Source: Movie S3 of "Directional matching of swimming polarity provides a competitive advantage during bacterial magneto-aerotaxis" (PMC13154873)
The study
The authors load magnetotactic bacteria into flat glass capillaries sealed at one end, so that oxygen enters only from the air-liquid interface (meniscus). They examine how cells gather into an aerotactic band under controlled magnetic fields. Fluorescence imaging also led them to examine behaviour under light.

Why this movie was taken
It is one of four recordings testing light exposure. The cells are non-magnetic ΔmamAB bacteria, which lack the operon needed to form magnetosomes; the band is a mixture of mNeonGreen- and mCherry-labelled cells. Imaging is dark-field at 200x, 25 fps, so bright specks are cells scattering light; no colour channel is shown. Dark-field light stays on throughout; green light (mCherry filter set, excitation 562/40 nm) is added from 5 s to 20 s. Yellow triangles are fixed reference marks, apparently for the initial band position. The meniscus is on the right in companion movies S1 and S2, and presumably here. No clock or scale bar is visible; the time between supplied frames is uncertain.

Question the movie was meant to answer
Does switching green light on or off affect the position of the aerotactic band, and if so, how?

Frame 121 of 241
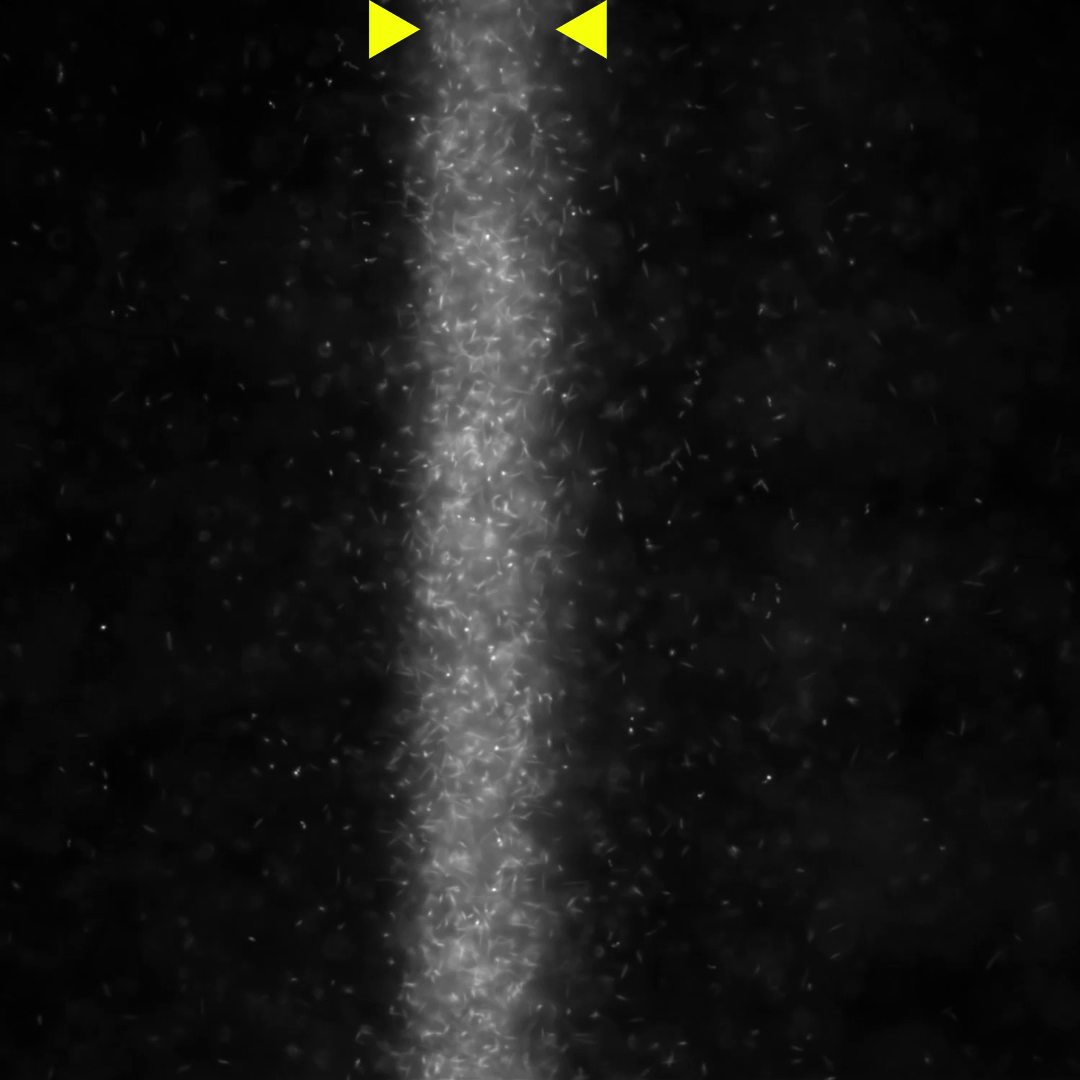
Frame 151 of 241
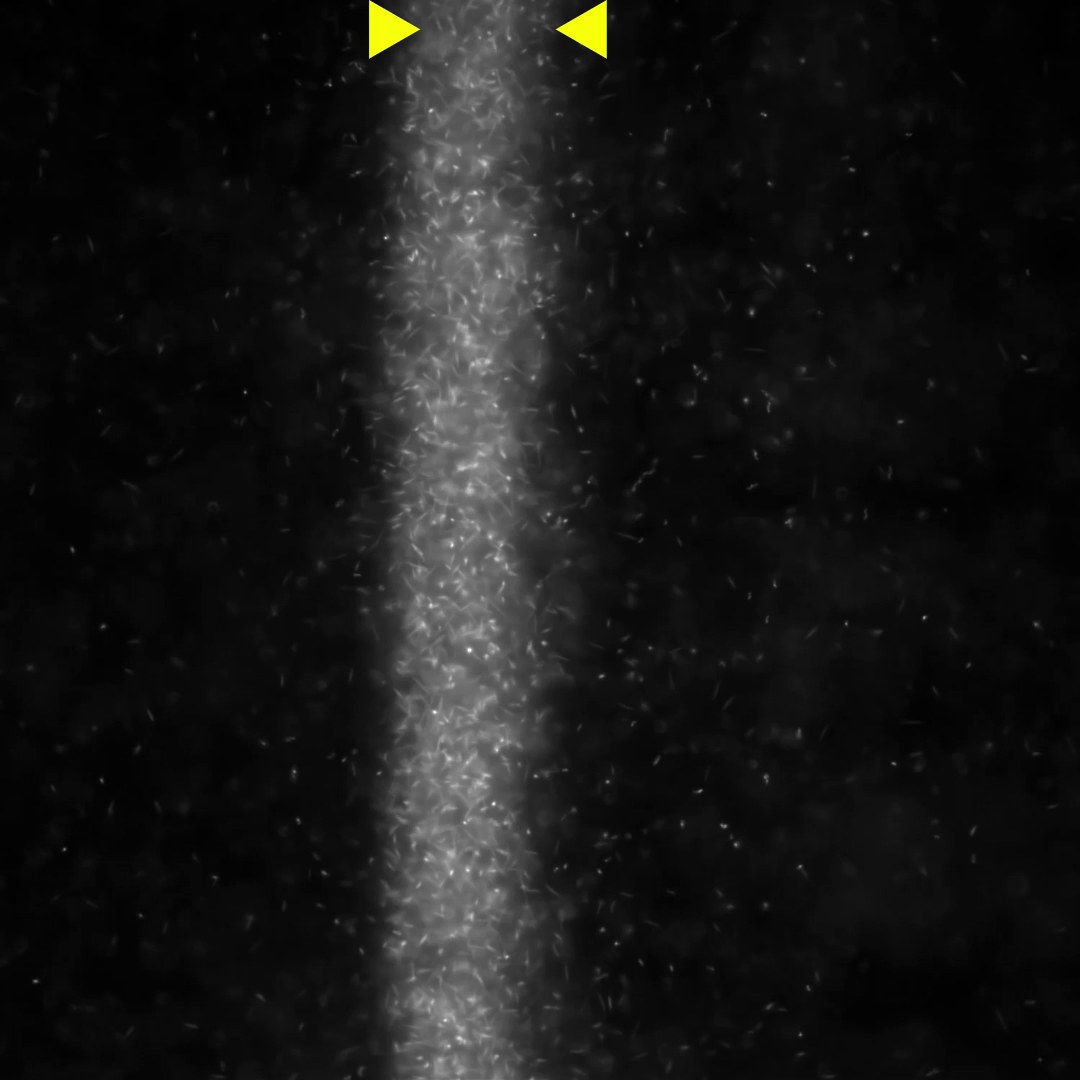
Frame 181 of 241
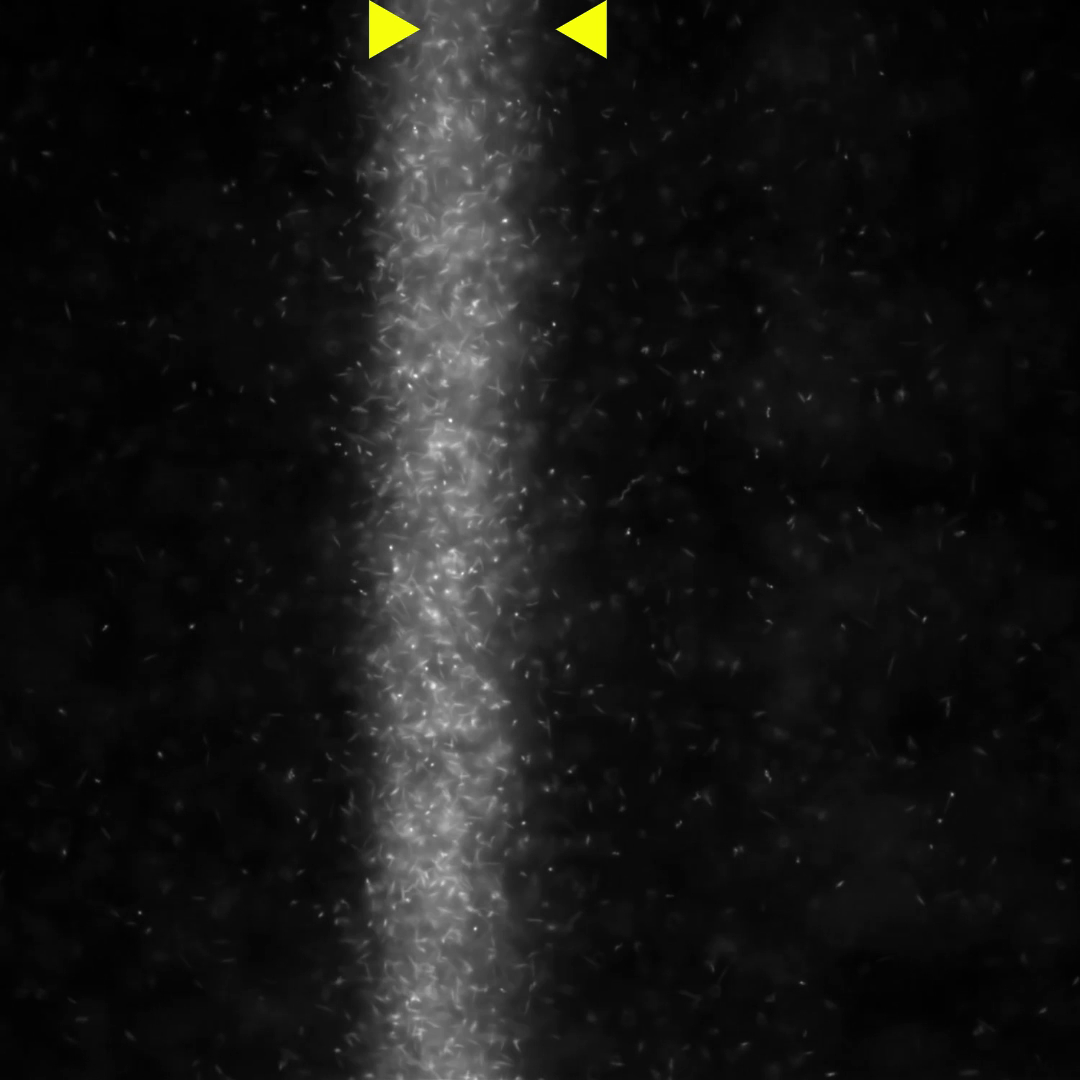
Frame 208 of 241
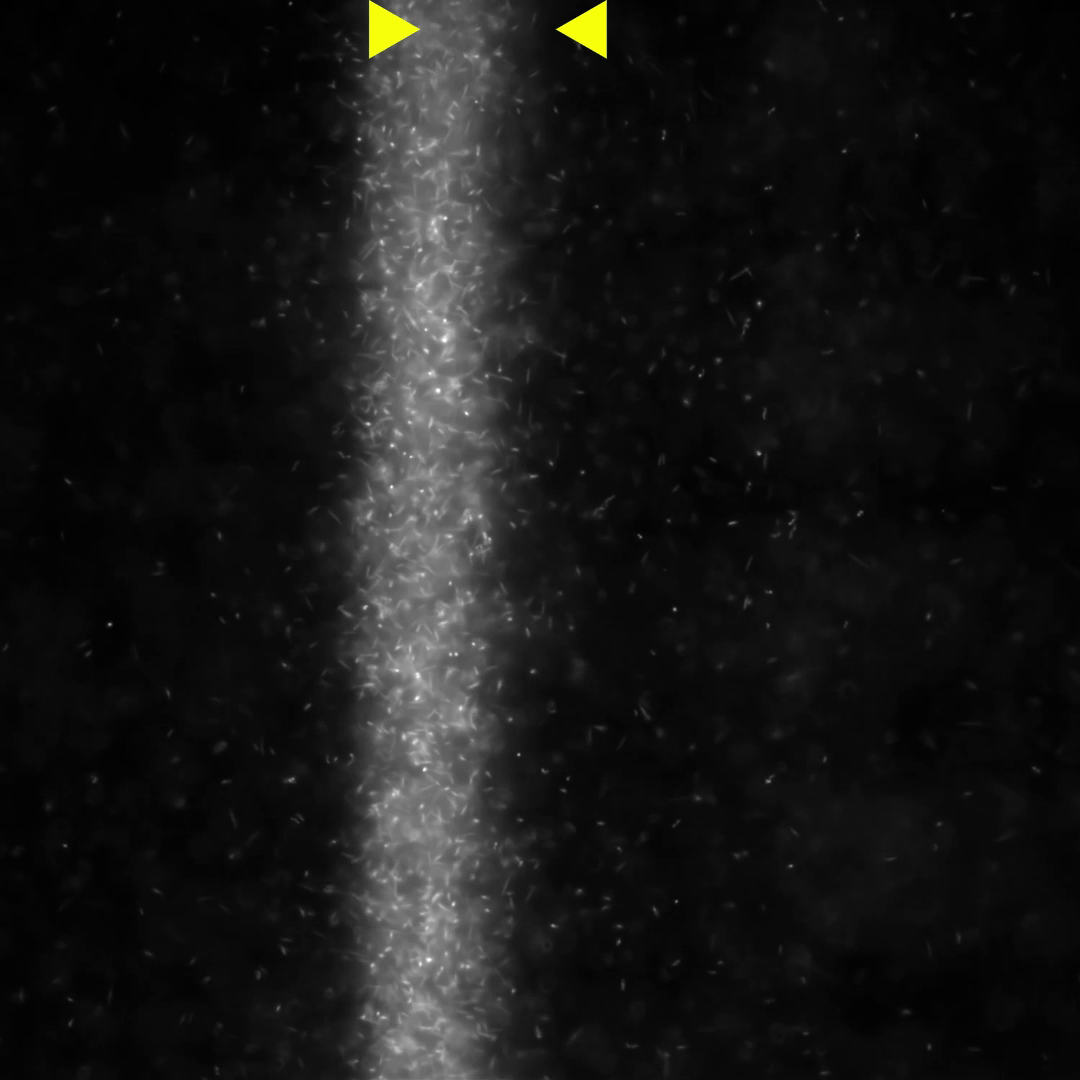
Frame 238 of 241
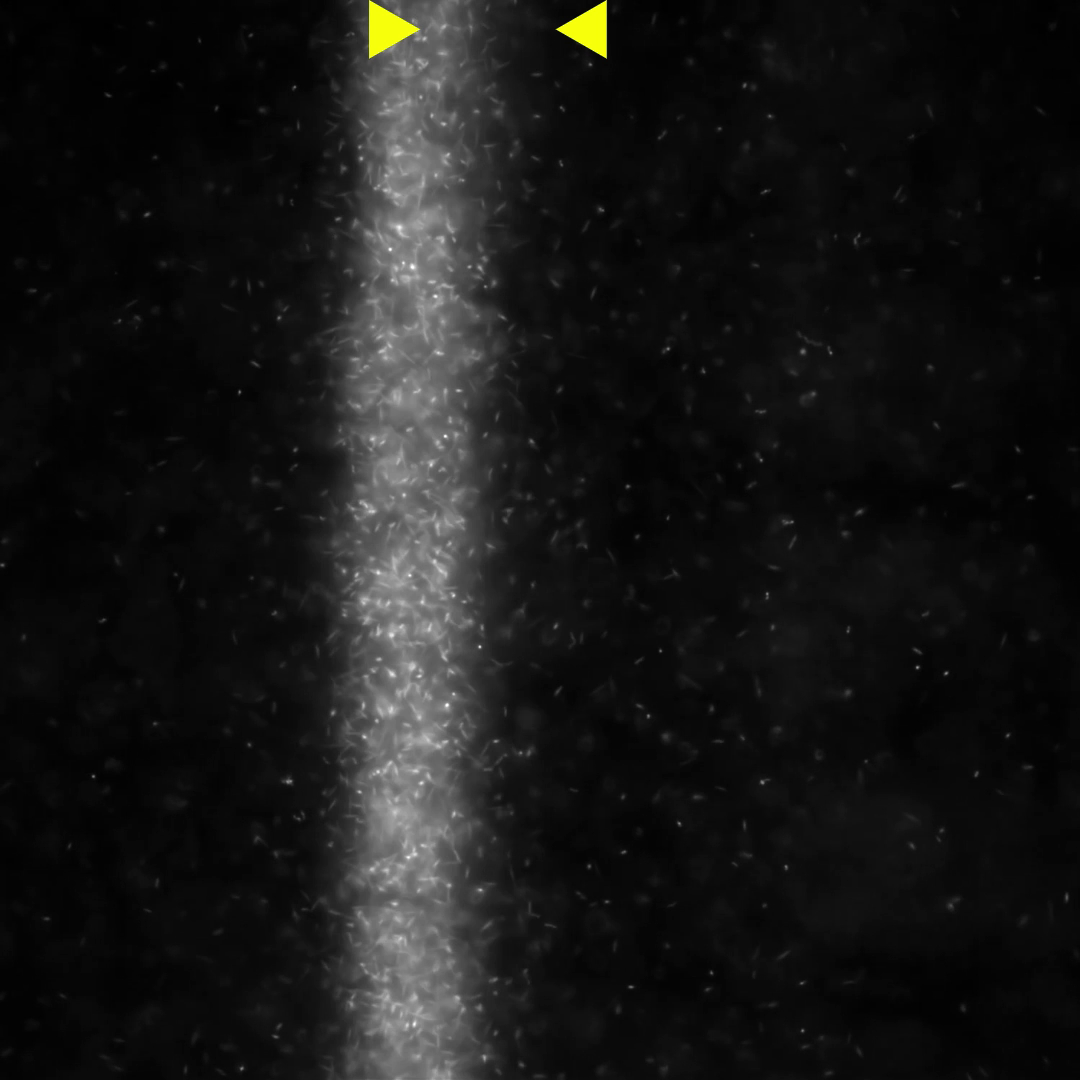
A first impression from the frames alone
Sustained band drift after green light ends, past its starting position. Frames: after the light label disappears (between 117 and 121), the band changes little for about ten frames. It then moves steadily away from the presumed meniscus, crosses its pre-light position and ends about 0.6 band width from the start with no return. This is much faster than the baseline creep. Known: band position depends on oxygen supply and respiration, and cells swim far faster than this drift. Inference: a slow variable, such as oxygen consumption falling after light, may be moving the preferred zone. Simple recovery from a light effect would stop at the start position, so the overshoot suggests either a lasting after-effect or an unrelated change in the gradient. There is no equally long unlit control.

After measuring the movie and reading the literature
Bacterial band retreats after green light ends
In the one green-light recording, a band of swimming bacteria really does slide away from the air side after the light goes off and past where it began, but it was already creeping that way and the light had first moved it slightly towards the air, so the starting position was probably not a resting position and the cause cannot be told.

The key limit comes first: this is one green recording with about 5 s of unlit baseline, no sham pulse and no oxygen measurement. The movement can be checked; its cause cannot.

These bacteria gather where oxygen suits them, in a band below the air surface. The first reader saw the band slide away from the air after green light ended, past its start. That is real. Its centre went from 481 px late in the light to 410 px, 67 px (0.58 band width) past the start, with both edges and three of three image thirds agreeing. The glass background did not drift, and free specks show no flow large enough to carry the band, in a test that recovered an artificial shift.

Two measurements change its meaning. The band was already creeping the same way at 1.06 px/s. Carried forward, that gives about 42 of the 67 px (35-49 by choice of window). The excess is about 25 px. And light-on was not a null: the creep reversed, the band moved 12 px towards the air, then turned back with light still on. Retreat quickened about 1-3 s after true light-off.

After blue light, 2 of 2 other recordings with a light-off also retreat, at broadly similar late speeds; neither passes its start. S2 and S3 share the same patch of glass (correlation 0.57 and 0.39, flipped control about zero), yet the band starts 60 px apart and moves in opposite directions before the labelled light. I infer S3 did not begin at rest. Earlier illumination is a possible reason; the order of recordings is unknown.

Some evidence cuts against a light response. S1 swings between 2.6 and 8.3 px/s with no labelled light change, so speed changes of this size are not proof of a trigger. The late-light turn only regains baseline speed. S2 briefly kept moving towards the air after light-off.

I favour a weak green version of the blue response, released at light-off, on top of an unsettled drift, at about 50%. Reduced oxygen consumption, as the reader proposed, is possible: a published model says consumption affects band position and dynamics (PMC4077765). Sensory rebound and coincidental drift also remain.

The paper states the green-off shift in words and asks for more work; its legend calls green-on undetectable. What I add is the trace, the creep, the small green-on movement and the shared field. The finding is modest and already in print, with a useful caution about its baseline.

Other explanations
These overlap; the probabilities do not sum to 1.
(1) A slow variable such as reduced oxygen consumption after light (first reader's idea), about 30%, untested. For: sustained retreat without return; a published model for this species finds consumption affects band position and dynamics (PMC4077765). Against: nothing here measures oxygen; the retreat is already slowing at the end.
(2) Sensory adaptation with rebound at light-off, about 30%, untested. For: forward shift fades while light is on. Against: late-light speed only returns to baseline; no end of the rebound in 20 s.
(3) Unrelated drift with coincidental timing, about 20%. For: same direction as pre-light drift; S1 shows unprompted speed swings; the band was elsewhere and moving at the start of S2. Against: two velocity changes follow light-on and light-off; over hours bands in Fig. S7 creep towards the meniscus, about 0.6 mm in 150 min.
(4) Stage drift or bulk flow, under 3%: fixed background; flow test with passing injected control.
(5) Display or bleaching, under 2%: the light adds about 1 grey level, which cannot move both edges by 60-70 px.
(6) mCherry-specific photochemistry: not testable. The legend says wild type also lacked a green-on response (not shown), and says nothing about green-off in wild type.

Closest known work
Nearest: PMC13154873, the source (opened, passages plus legends and Fig. 7): same green-off event in words. Left as new: the numbers, the pre-light creep, the small green-on movement in 1 recording that conflicts with the stated null, and the shared field with S2.
PMC4077765 (opened, keyword passages): same species, capillary bands, oxygen model; no light-off response in passages read.
PMC6532209 (opened, keyword passages): Magnetospirillum photoreceptor genomics; AMB-1 towards visible light, XM-1 towards UVA; no band light-off data there.
PMC12442639 (opened, keyword search): oxygen-threshold receptors in this species; nothing on light response found.
MC-1 blue-light band shift and P. magneticum light response: known only through the source's discussion; those papers were not opened.

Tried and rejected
Stage drift and bulk flow rejected. Ordering S2 and S3 by stuck specks failed, at chance even within S3, so that null means nothing; background correlations show the shared field but do not order the movies. A check returned no output and a check crashed; both were rerun. S4 was not used for speed because the stage was moved. In S1 only the trailing edge was used because the band is partly out of frame. My first version called S2 and S1 retreat ranges narrower than the 2-4 s windows show; corrected here.

